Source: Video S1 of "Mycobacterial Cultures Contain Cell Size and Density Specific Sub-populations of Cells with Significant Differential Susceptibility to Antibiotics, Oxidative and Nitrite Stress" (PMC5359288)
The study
The authors sort Mycobacterium smegmatis and M. tuberculosis cells from mid-log phase cultures into short-sized and normal/long-sized cells, describe both groups, and test how each responds to antibiotic, oxidative and nitrite stress.

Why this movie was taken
It is part of the basic description of short cells, without any stress agent. It follows one live M. smegmatis mc2 155 cell, given as 3.59 µm long at the start, from a mid-log phase culture, on an agarose pad with Middlebrook 7H9 medium at 37°C. Imaging is label-free DIC with Z-stacking, one image every 10 min according to the methods. The coloured dots are not fluorescence: the authors added them to track individual cells, and a new colour marks a newly tracked cell. Single panel; no clock or scale bar is visible in the first and last frames, and the total duration is not stated. The file has 450 frames, but only about 56 are distinct, so images are repeated.

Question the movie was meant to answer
What does a single short cell do over time on fresh medium, and if it produces progeny, how do their sizes compare?

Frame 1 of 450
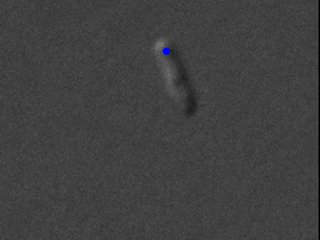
A single *Mycobacterium smegmatis* cell sits alone on nutrient agarose at 37°C, a short rod that has yet to show whether it can grow and found a lineage. It is encased in peptidoglycan, arabinogalactan and a mycolic acid outer membrane. Other work shows that mycobacteria, unlike *E. coli*, do not elongate along their side walls: the scaffold protein Wag31 (DivIVA) gathers wall synthesis near the poles, and the old pole inherited from earlier generations usually grows faster than the new one made at the last division. FtsZ then organises a septum, often off centre, and the daughters part abruptly when the outer wall layer breaks. Uneven growth and septum placement can both make sisters unequal.

The movie asks whether a short cell is a viable, growing member of the population or an arrested by-product, and whether it yields progeny of similar or differing size. At the start this cell, given as 3.59 µm long, is one continuous, gently curved rod with no clear constriction and no neighbours, so any later cells close by should be its descendants. DIC shows only its refractile relief, so an early septum could be present but unseen, and one frame cannot tell growth from dormancy or identify the old pole.

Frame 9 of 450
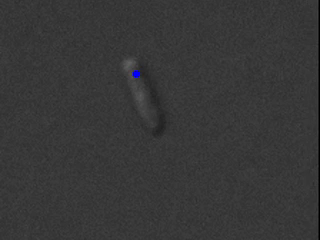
The cell has not visibly grown or begun to divide. It remains one undivided rod of about the same length, with no daughter beside it and no clear constriction, although the tracking dot hides part of the wall near one pole. This does not show that it is dormant. Allowing for repeated images, the interval probably covers only about one 10-minute step. In other work *M. smegmatis* takes roughly three hours to double in rich medium, so a growing cell of this size would add only about 0.1 to 0.2 µm of new polar wall, too little to measure against these soft DIC edges. A lag while it adjusts to the pad would look the same.

The whole rod has shifted by less than half its own length while keeping nearly the same orientation. *M. smegmatis* has no flagella, so this is probably the pad settling or stage drift rather than motility, and it says nothing about which pole is growing.

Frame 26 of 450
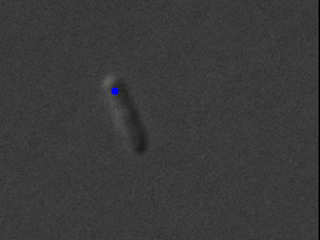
The cell is still undivided but is probably already elongating, slowly. This interval adds two imaging steps, about 20 minutes, making half an hour since the start. Its pole-to-pole length creeps up by about 2%, or 0.1 µm. No single step exceeds the blur at the poles, but the small gains all go the same way. A three-hour doubling, known from rich medium, would have added about 0.3 µm over this interval and 0.4 µm in all, so wall synthesis is running well below that rate rather than being stopped.

Slow growth would fit a cell adjusting its metabolism after handling, or one with a low rate of its own; the movie cannot show which. No constriction is visible along the rod. Its shaded flank has become stronger and more continuous, which probably reflects a change in focal plane rather than new wall or a septum. The cell keeps its rod outline, with no sign of lysis.

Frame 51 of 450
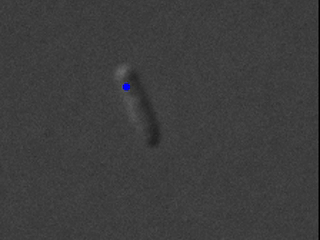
The cell keeps elongating slowly and has not divided. Over three imaging steps, about 30 minutes, its pole-to-pole length rises by about 3%, or 0.1 µm. Each gain is close to the blur at the poles and focus also varies, but the increments continue in one direction at much the same rate as before. A cell on the three-hour doubling time would have added about 0.4 µm. Since growth is neither absent nor speeding up, nothing here shows a cell emerging from a lag; a low but steady rate of wall synthesis describes it better.

Any new wall would be expected at the poles, but the whole rod has shifted again and offers no fixed landmark on its surface, so the faster pole cannot be named. The hand-placed dot cannot serve as one. There is no clear constriction, although the dot hides part of the wall. The intact, smooth rod gives no sign of lysis.

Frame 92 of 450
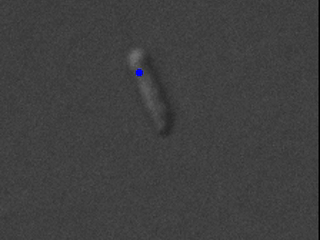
The cell is still elongating slowly and remains a single rod. Over five imaging steps, about 50 minutes, its pole-to-pole length rises by about 5%, or 0.2 µm. The gain comes in small increments with no sudden jump. Focus changes toward the end, so the exact figure is uncertain, but the trend continues at about 1% per 10 minutes, the same rate as before.

A three-hour doubling would have added about 0.7 to 0.8 µm here, so wall synthesis is well below that rate. A cell recovering from transfer to the pad would be expected to speed up, and this one does not visibly do so. A low growth rate carried over from culture or intrinsic to this cell fits at least as well; the movie cannot separate them.

Insertion at the poles remains an inference, since no surface landmark shows where wall was added. The redistributed shading along the flank and near one pole is probably focal, not a septum. No clear constriction is visible, though the dot still covers part of the wall.

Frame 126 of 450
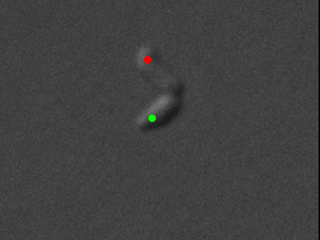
The cell has divided: its two daughters have snapped apart into a V. A nearly straight rod folds to roughly 120° within one imaging step, then closes slowly to about 90° over the next half hour. In other work, *M. smegmatis* separates within about 10 ms once the septum is finished, and daughters joined by a remaining hinge take this V shape (PMC4999543). They still touch at the hinge here.

A septum was therefore probably present by frame 92, despite no visible constriction, and the founder was probably already late in its cycle when the movie began. It separated at about two hours, having added only about 0.4 µm as an intact rod, so this short cell is viable and fertile.

The daughters are broadly similar but not identical: the one at the fainter end is about 2.4 µm long and its sister about 2.0 µm, with blurred ends. Its faintness is probably DIC direction, not lysis. Regrowth is only just becoming measurable.

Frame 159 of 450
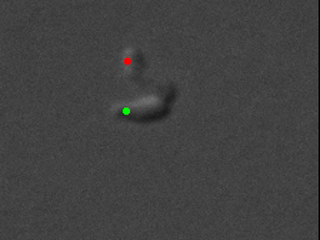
The daughters are still folding together at their hinge, and both have probably resumed growth. Over about 40 minutes, the angle between them closes gradually from about 90° to 55 or 60°, mostly as the strongly contrasted daughter swings toward its sister. The abrupt break is thus followed by slow rearrangement, probably from growth against the pad while remaining wall or adhesion holds the new poles together.

That swinging daughter appears 10 to 15% longer, by 0.2 to 0.3 µm, increasing stepwise. This is close to the 0.3 µm expected from a three-hour doubling, although its rotation also changes the DIC shading and blurs the hinge end. The fainter sister seems to gain a similar fraction: its free tip moves away from the hinge and its better-lit end stretch lengthens. It therefore stays the longer of the two, though part of it is nearly invisible.

The hinge now identifies the new poles and the free tips the mother's poles, but cannot yet show which end is growing. Neither daughter has visibly constricted or lysed.

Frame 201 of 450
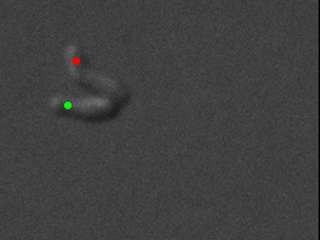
The fainter daughter has developed a sharp bend, raising the possibility of a second division, while both daughters keep growing. Over about 50 minutes, its hinge-side half swings closer to its sister, mainly early in the interval, while its free-tip half keeps almost the same direction. The two halves now meet at roughly 115 to 120°.

A finished septum giving way would produce this V, but the change is gradual, a weaker kink was probably already present at the start, and no gap is visible. Uneven growth against the pad while the new pole is held at the hinge could also bend one undivided rod, so I would not yet count three cells.

The better-contrasted daughter gains perhaps 15 to 20%, near the 20% expected from a three-hour doubling. Its sister lengthens by a similar fraction and becomes easier to follow as its hinge-side half turns away from the DIC shear direction, where contrast is weak.

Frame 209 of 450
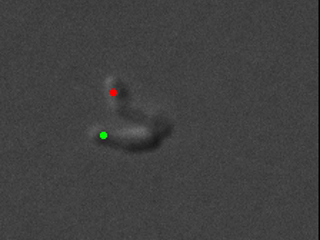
Both daughters are holding their arrangement, and no new division can be called. This interval probably covers only one imaging step, about 10 minutes. The pair has shifted together by about half a daughter's length or more with almost no change in orientation, as expected if the pad or stage moved rather than these non-motile cells. It therefore says nothing about how firmly the hinge holds them.

The fainter daughter keeps its bend at about the same angle, with no sudden further folding. Its shaded flank now runs more continuously around the bend and no gap opens there, which slightly favours a single bent rod. However, focus or DIC shading has also changed, and a finished septum still joined by outer wall could look the same.

A three-hour doubling would lengthen each daughter by only about 4% here, roughly 0.1 µm. The better-contrasted one may be marginally longer, but its blurred ends make that unmeasurable. Neither shows lysis.

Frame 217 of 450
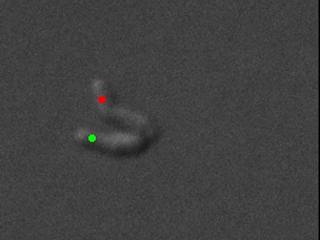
The two daughters keep their folded arrangement, and no new separation can be called over what is probably one 10-minute step. Any second division would have to lie at the bend in the fainter daughter. Its hinge-side half now stands out as a distinct rod segment lying nearly alongside its sister, but the two halves still meet at about 120 to 125°, the same within error, so nothing has snapped there.

The lit flank is now interrupted at the bend and the relief reverses across it. That could mark a septum between two cells, but DIC would also reverse shading where one continuous rod curves through the shear direction, and focus has changed. The continuous shading I took as slight support for a single bent rod is therefore not reliable evidence.

Both cells remain intact. The better-contrasted daughter may be 2 to 3% longer, compatible with continued polar growth but within the blur at its ends.

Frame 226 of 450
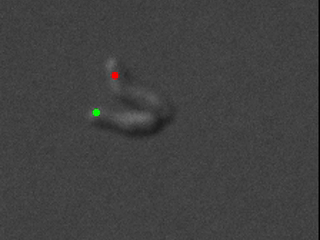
The two daughters show no measurable growth and no new separation over what is probably one more 10-minute step. A three-hour doubling would add only about 4% to each, and the better-contrasted daughter keeps the same length within error. Its free tip has also lost relief and lies partly under the dot, so the earlier hint of a 2 to 3% gain cannot be checked here.

In the fainter daughter, the halves still meet at about 125°, and the lit flank is interrupted a little more widely at the bend. A maturing septum could do that, but relief has softened elsewhere in the pair too, so a change of focus is at least as likely. The bend has held nearly steady for three steps, which argues against a fresh snap but cannot exclude an unbroken septum.

Both daughters shifted together by roughly a third of a cell length while keeping their fold, as in earlier passive drift. Neither shows lysis.

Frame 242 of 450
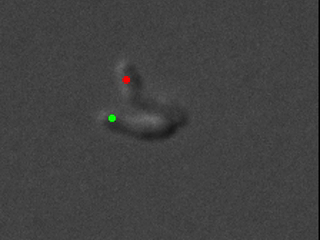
The two daughters keep their folded arrangement and no second separation has occurred over what are probably two imaging steps, about 20 minutes. In the fainter daughter, the halves still meet at roughly 115 to 125°, so nothing has snapped at the bend. Its shaded flank again runs continuously from the free-tip half around the bend, while the lit ridge of the hinge-side half has faded, all within the last step. Growth or septation would not reshade a whole cell that fast, so this is probably a focus change. It removes the weight from the widening interruption noted earlier, but a septum under unbroken outer wall remains possible.

The better-contrasted daughter's free tip now shows beyond its dot, and it measures perhaps 5% longer. That fits the 8% or so expected from a three-hour doubling, though most of the gain appears in one step as the tip becomes visible, so it is not firm evidence of polar growth. Neither daughter shows lysis, and their joint shift looks like passive drift.

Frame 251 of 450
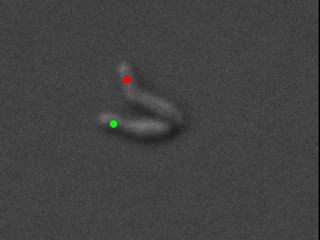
The two daughters are still intact and joined or touching at their new poles, and no second separation has occurred over what is probably one 10-minute step. The fainter daughter now shows its whole length in relief: one lit ridge runs from its free tip around the bend to the hinge, without a gap or notch. Because both cells changed shading together, this is a focus change rather than new wall. It nevertheless favours one bent rod over two separated cells, and the earlier interruption at the bend was probably optical. The halves still meet at about 125°, so nothing has snapped, although DIC could miss a septum beneath continuous outer wall.

With the clearer view, the sisters look similar in length along their curved axes, within the uncertainty at the hinge, so no marked size asymmetry is evident. They separated probably 2.5 hours or more ago, so on the three-hour doubling known from rich medium they could be nearing division. Neither has a definite constriction, and growth over this step cannot be measured across the focus change.

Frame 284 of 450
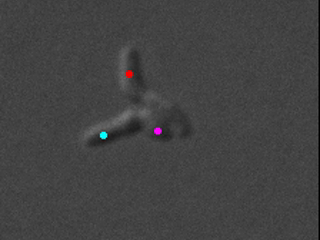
The better-contrasted daughter has divided, bringing the lineage to at least three cells. Over roughly 30 minutes it stays a single rod and perhaps lengthens slightly, then within one imaging step it breaks into a V. The half carrying its free tip, the mother's pole, swings round, and the hinge-side half points away at roughly 110°. So abrupt a fold fits the same outer-wall tearing at a finished septum as the first division. It comes about 3 hours 40 minutes after that separation, close to the 3.6-hour mean interval reported for this species (PMC6978421).

The free-tip cell is the longer, at about 2.5 µm against roughly 1.7 µm for its defocused sister. That could mean an off-centre septum, or unequal growth of the two ends after the site was chosen.

The other daughter may also be two cells already. In the first step its free-tip half swings round, tightening the bend abruptly from about 125° to 100°. It partly reopens, then opens to nearly 140° as the hinge-side half is carried along by its sister's break. A single stiff rod would not be expected to flex so readily. The authors' marker still treats it as one cell, and defocus hides the junction, so separation there remains unproven.

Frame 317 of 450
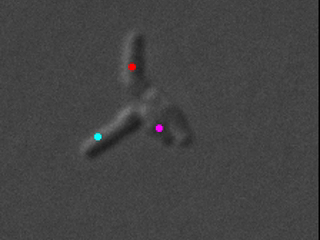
The three clearly resolved cells keep growing, and no further separation is evident. Over about 40 minutes, the free-tip cell from the latest division lengthens by perhaps 10%, while the V with its sister closes gradually to about 95 to 100°. As after the first division, slow rearrangement follows the snap, probably driven by growth against the pad and remaining wall contact.

The hinge-side sister briefly comes into clearer relief and is about a third shorter, so the inequality is real, though its ends remain blurred and the ratio approximate. An off-centre septum would explain it; so would unequal polar growth on either side of a central one.

In the other first-generation daughter, the stretch from bend to free tip lengthens by about 15 to 20%. That fits polar growth at the free tip, but insertion on the bend side cannot be excluded. When it is clearest, its hinge-side half is a coherent, blunt-ended rod beside the shorter sister, joined to the bend only by a dim short arm. The arm lies close to the DIC shear direction, where contrast is weak, so this does not decide between one bent rod and two abutting cells.

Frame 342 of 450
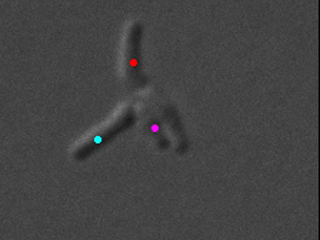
The lineage keeps elongating, and no new snap occurs over about three imaging steps, roughly 30 minutes. The free-tip cell from the latest division lengthens by about 10 to 15%, matching the 12% expected from a three-hour doubling, so growth now looks close to full rate. Its shorter sister remains too blurred for a reliable length gain, and the V between them stays near 90°.

The free-tip stretch of the other first-generation daughter gains about 10%. Its hinge-side rod may also have grown or slid, as its far end now extends past the short cell beside it. At the bend, a shaded edge increasingly faces a separate lit ridge, the relief expected where two poles abut. Together with the way this bend flexed when the sister snapped, that makes two cells separated by a septum more likely than one bent rod. Curvature through the DIC shear direction could still mimic this boundary, and the authors' marker still follows only one cell there.

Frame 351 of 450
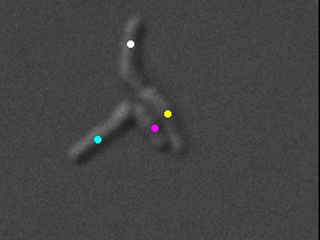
The lineage now most likely comprises four cells, because the second first-generation daughter also resolves into two. Its free-tip cell ends just short of a separate, blunt-ended rod beside the small sister. The authors now track these two separately, which supports their being sisters but is their judgement, not independent evidence.

No new snap accompanies this over one 10-minute step. Relief changed in every cell, so focus has probably revealed a boundary already present. The abrupt flexing of this bend around the time its sister divided suggests the septum gave way earlier, but it cannot be timed, nor the degree of asynchrony. A snap is not required: in other work, some *M. smegmatis* daughters separate quickly while staying aligned (PMC4999543). The free-tip cell still curves near its new pole, so the old bend was partly curvature within one cell.

The small cell from the other division, now visible along most of its length, remains about a third shorter than its sister. The newly resolved pair is nearly equal, at about 3.4 and 3.2 µm, suggesting variable septum placement or uneven growth since separation.

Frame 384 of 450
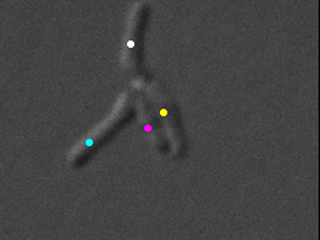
All four cells are probably still elongating, and none has visibly divided again over about four imaging steps, roughly 40 minutes. The free-tip cell with the strongest relief lengthens by about 10 to 12%, somewhat below the 17% expected from a three-hour doubling, though its blurred ends allow either rate. Its outer tip and that of the other free-tip cell move apart by a similar fraction, which whole-field drift cannot explain. The two cells lying side by side also seem to extend, but focus changes make their gains unreliable.

The small cell remains about a third shorter than its sister, so the inequality persists during growth. The V between them closes to about 65 to 70°, again gradually, as expected from growth against the pad with the new poles held close.

A separate bright patch emerges where the other pair meet. It fits the abutting poles of two cells and supports the four-cell count, but relief there is too variable to assign it to either pole or infer another division.

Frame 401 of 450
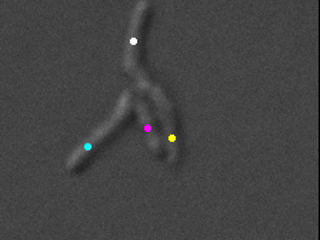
The four cells show no new separation over about two imaging steps, roughly 20 minutes, but the junction of the less unequal pair is now clearer. The free-tip cell appears to turn sharply near its new pole and continue into the bright patch, where its hinge-side sister begins as a separate, blunt-ended rod. I earlier could not assign that patch; it now probably belongs to the free-tip cell. All cells changed shading together in the last step, so focus revealed this arrangement. A septum at the remaining kink cannot be excluded.

The hinge-side sister looks at least 10% shorter, but neither cell of this pair can be measured fully: the free-tip cell reaches the field edge and the sister's far end is faint. The inequality is in any case milder than in the other pair, where the small cell remains about a third shorter. Off-centre septa, unequal polar growth or both could contribute.

The longest fully visible cell gains perhaps 5 to 8%, near the 8% expected from a three-hour doubling. No cell shows lysis.

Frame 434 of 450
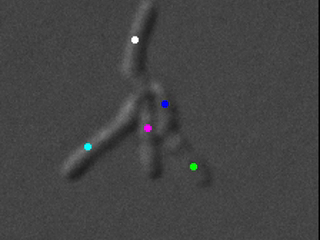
The lineage has most likely reached five cells, because the hinge-side cell of the less unequal pair has divided. Over about 30 minutes it stays one gently curved rod, then within one imaging step its outer half swings away, leaving an offset and a blurred gap. The halves meet at about 135 to 140°, a shallower fold than before, but the suddenness fits outer-wall tearing at a finished septum. Its sister and the other pair show no division, so timing is asynchronous.

The new daughters look roughly similar, but the outer one is too defocused to measure well. Together they measure about 5 µm, far more than their mother's visible 3.6 µm and more than one step of growth allows, so part of the mother was hidden and this pair was probably closer to equal than it looked. The small neighbouring cell also straightens and shows more of its length, still about a third shorter than its sister.

The bright patch at the free-tip cell's short arm fades, and a new bright spot appears slightly farther along, at the inner daughter's pole. These are probably two adjacent poles catching the contrast in turn, so the earlier patch can still belong to the free-tip cell.

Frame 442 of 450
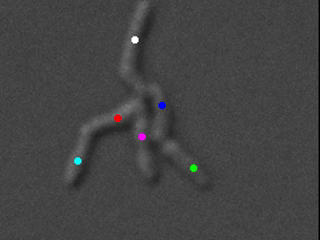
The lineage has most likely reached six cells, because the larger cell of the unequal pair has divided. In one imaging step, this nearly straight rod folds to about 130 to 135°, as expected when outer wall tears over a finished septum. It divides about 3 hours 10 minutes after its birth, half an hour sooner than its shorter-born mother. Its daughters are nearly equal, about 2.5 and 2.7 µm, with the hinge-side one perhaps slightly longer, though its inner end overlaps the small cell. That small cell, born at the same time and now about 3 µm long, has not visibly divided. It narrows slightly beside its dot, but a septum cannot be called.

The previously defocused outer daughter of the other recent division now shows as a rod roughly equal to its sister, supporting that division. The remaining free-tip cell has a clear short arm beyond its kink. The arm ends where the earlier bright patch lay, while the inner daughter's own curved pole lies just beyond it, so that patch was most likely the free-tip cell's new pole. A septum at the kink remains possible.

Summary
A single *M. smegmatis* cell grows on fresh medium and founds a lineage of most likely six. In other work, mycobacteria insert wall near their poles, build a septum and then separate within milliseconds, often into a hinged V (PMC4999543); the abrupt V-folds here fit that ending. The file holds 54 distinct images, so at one per 10 minutes it covers 8 hours 50 minutes.

The founder gains only about 0.4 µm as an intact rod, at a steady 1% or so per 10 minutes from the start, then divides at 2 hours (frame 101), so it was probably already late in its cycle. One daughter divides at 5 hours 40 minutes (frame 284). The other is resolved as two cells by 7 hours (frame 351); its bend flexed abruptly around frames 259 and 284, so it may have separated earlier. Two of the four granddaughters divide at 8 hours 40 and 8 hours 50 minutes (frames 434 and 442). After the first division, growth was often close to a three-hour doubling. No cell visibly lysed. Division is not fully synchronous, and sister lengths vary from one division to the next.

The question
This movie answers it for one lineage. It clearly shows that this short cell is viable and fertile, with descendants that also divide (frames 101, 284, 434, 442). The first daughters are broadly similar, about 2.4 and 2.0 µm at separation. The shorter of them then gives a clearly unequal pair, about 2.5 and 1.7 µm, and the small sister stays about a third shorter (frames 284 to 434). The longer gives a nearly equal pair, about 3.4 and 3.2 µm when first resolved (frame 351). The last two divisions look roughly equal (frames 434, 442). So one short cell yields both similar and markedly unequal sisters. Defocus, overlapping ends and a single lineage prevent firm ratios or frequencies.

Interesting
The founder lengthened at about 0.2 µm per hour, whereas its daughters each averaged more than 0.5 µm per hour. The founder's rate showed no gradual rise that would mark recovery from handling. The step up may belong to division itself or to an unseen change in conditions. Confidence in the difference is good, in its cause low; many founders of known cycle stage would test it.

Later descendants may divide at greater length. Measured as the daughters' combined length, the founder divided at about 4.4 µm and its shorter daughter at a little over 4 µm, but the last two mothers at about 5 µm. Fresh medium could raise division size, or the first septum could already have been committed in culture. Confidence is low to moderate; membrane dye with a septal marker would test it.

In the unequal pair the longer sister carries the older pole and divides first, while the small one, at about 3 µm, has not. Faster growth at the old pole, known from other work, could explain both. Among the first daughters, by contrast, the shorter one snapped visibly first, although the longer may have held an unseen septum. FtsZ and replisome reporters would settle the order.

Sisters fold slowly together for tens of minutes after snapping. The same closing, from about 85° to 45° over some three hours, occurs in a longer cell in another movie of this study, treated with peroxide, so it is not special to short cells. Growth against the pad with retained wall contact could drive it, but this is a guess; fluorescent D-amino acid pulses and varied pad stiffness could test it.

